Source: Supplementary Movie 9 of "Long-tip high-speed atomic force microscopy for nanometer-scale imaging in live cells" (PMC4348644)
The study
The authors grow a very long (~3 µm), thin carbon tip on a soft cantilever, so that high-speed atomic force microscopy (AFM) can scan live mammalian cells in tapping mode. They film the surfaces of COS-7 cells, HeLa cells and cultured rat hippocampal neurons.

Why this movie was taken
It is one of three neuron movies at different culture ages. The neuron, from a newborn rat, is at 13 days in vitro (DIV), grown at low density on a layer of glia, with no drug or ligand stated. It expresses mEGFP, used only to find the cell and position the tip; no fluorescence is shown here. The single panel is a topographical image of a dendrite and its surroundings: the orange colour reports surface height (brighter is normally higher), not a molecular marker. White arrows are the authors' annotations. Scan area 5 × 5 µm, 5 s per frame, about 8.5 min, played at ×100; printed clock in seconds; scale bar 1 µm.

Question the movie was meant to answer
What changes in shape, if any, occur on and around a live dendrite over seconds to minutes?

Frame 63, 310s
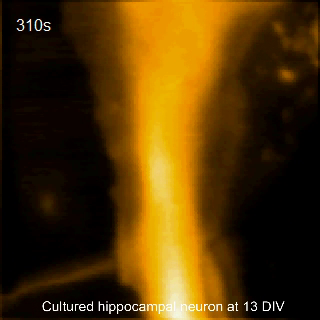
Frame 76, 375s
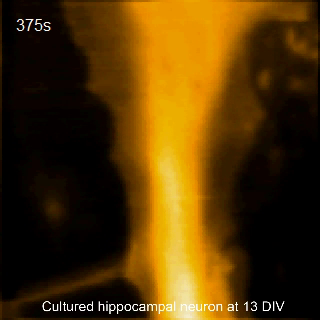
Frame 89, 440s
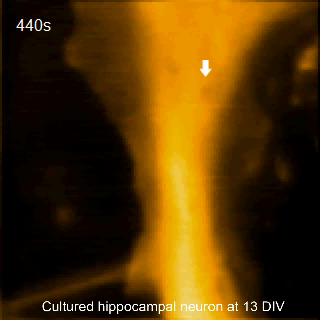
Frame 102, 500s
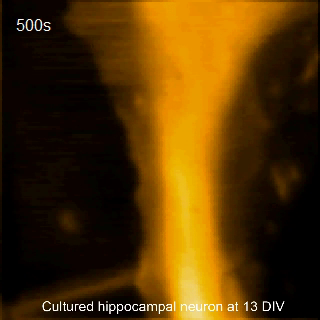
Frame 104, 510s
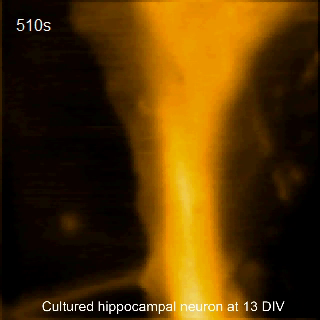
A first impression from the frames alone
A second margin bulge travels the same way, up the dendrite, at under 1 µm/min. Seen: the blunt point on this skirt lies successively farther from the process at 395, 410, 425, 440 and 455 s. It moves about 0.7-0.8 µm in 60 s, while the isolated mound drifts slightly the opposite way. The notes call this pushing out a point, then losing it and growing a new one farther up. The intermediate frames suit one travelling protrusion at least as well. With the 85-145 s episode, this would give two waves with the same direction on the same flank. Inference: the direction may reflect a fixed source near the process junction or a polarity of the dendrite, whose soma direction is not given.

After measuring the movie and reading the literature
Bulge on dendrite's thin skirt slides, after reversing
On the thin membrane skirt beside one live dendrite, one blunt bulge slid about 1 µm along the edge in 70 seconds after first creeping a quarter of a micrometre the other way, and the film's other bulges moved in both directions, so no fixed direction is shown.

The cause of this movement is untested: the film has no actin label, no drug, no rotated scan and only one dendrite, and no calls remained for further tests.

What is seen. A thin membrane skirt fringes the dendrite. Viewed in every frame and measured at three height thresholds, its blunt bulge climbs 0.78 µm in frames 80-92 and 1.08 µm in frames 79-93. The upward run appears at 3 of 3 thresholds and the longest left-flank track, 21-22 frames, far exceeds the 7 of shuffled frames. The mound drifts the other way, so drift is excluded. The reader's observation holds.

What speaks against a smooth slide. The bulge pauses at frames 87-90, then jumps 41 px in 15 s, with protrusion above and retraction below. At the highest threshold a second peak sits above the main one at frame 80 and frames 83-90. I therefore put a lateral wave at 75% and serial handover at 20%.

The direction claim is weaker. In this one clean episode the bulge arose mid-flank and moved about 0.26 µm toward the slender process in frames 72-77 before turning, so a fixed source at that process is not supported. The 85-145 s episode has a net upward shift, but through coexisting points and jumps, not one travelling bulge. Runs go both ways on both flanks: left 4/4, 6/4 and 4/4 up/down at the three thresholds, right 2/4, 3/2 and 3/2. The whole-movie bias is upward, -0.71, but within its null spread of 0.73; a real bias is neither shown nor excluded.

Inferred. The best reading is an edge-parallel protrusion-retraction wave of a ruffling lamella. Actin dependence was shown in this paper only for COS-7 edges.

Source paper. It reports the sheet-like ruffling and its size; Figure 6 marks the skirt up to 360 s, and nothing describes travel along the edge. Figure 6a shows the soma below the imaged box, so up is probably away from the soma, if orientation is kept.

Literature. The nearest opened paper reports travelling protrusion waves along keratocyte edges (PMC3086868); fly dendrites carry two-way actin blobs at 1.4 µm/min (PMC6168249). What is left as new is one measured slide and turn on a dendrite skirt. None of the three other movies opened offered a usable repeat. It is a new setting for known behaviour, based on one case.

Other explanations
(1) Serial handover: an old point retracts as a new one protrudes above. For: upper peak at threshold 90 in f80 and f83-90, 41 px step in f90-93. Against: one main outer peak, moving stepwise, at 2 of 3 thresholds. About 20%; the two readings overlap, since a protrusion wave is itself a handover in fine steps. It is the better reading of 85-145 s, where peaks coexist and the apex jumps (156 to 117 at f19-20; 91 to 50 at f28-29, threshold 50). (2) Raster pushing: slow axis inferred vertical from streaks; slow scan is about 1 µm/s, some 65-75 times faster than the bulge, and a one-way push does not predict the reversal. Scan direction is not stated and rotation was not done; a non-directional tip effect stays open. About 4%. (3) Drift: excluded, mound and shaft do not move up. (4) Fixed source at the process junction: not supported; the bulge arose mid-flank, y 52-73, far above the process root (~y 250 or lower), and first moved toward it. Dendrite polarity as the cause: untested, one dendrite. (5) Cargo pushing the skirt: no raised body moved with the bulge; about 1%.

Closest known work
PMC3086868 (opened), nearest: travelling waves of protrusion along the keratocyte edge on high adhesion, period 100-400 s. Same: protrusion moving along a cell edge. Differs: migrating cell, whole leading edge. It cites Döbereiner 2006, 'Lateral membrane waves constitute a universal dynamic pattern of motile cells' (not opened). PMC6168249 (opened): F-actin blobs in fly dendrites, average 1.4 µm/min, 52.9% anterograde and 47.1% retrograde; same speed range and two-way, but inside the shaft, not an edge shape. PMC5372798 (opened): hippocampal actin waves from soma to tip, early-stage neurites. PMC4805541 and PMC3305346 (search abstracts only): actin waves widening neurites; curvature waves in Dictyostelium at ~35 µm/min. PMC4348644 (opened): reports the ruffling skirt. Left as new: the measured slide and turn of one bulge on a dendrite-shaft skirt. Searches cover open titles and abstracts only.

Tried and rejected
Curvature argmax: noisy, replaced by peak prominence. Whole-movie direction statistic -0.71 (upward) with null sd 0.73: no significant bias, but low power, so a bias is not excluded. Windows: f68-80 +0.92 (down), f80-96 -0.96 (up), f17-33 +0.61 (down), chosen after seeing the data. Run counts, up/down: left 4/4, 6/4, 4/4 at thresholds 50, 70, 90; right 2/4, 3/2, 3/2. Runs vary with threshold, so these are not independent events. COS-7 edge map: too coarse. Reading PMC6799977 was refused at the call limit; no further test could be run for this revision.

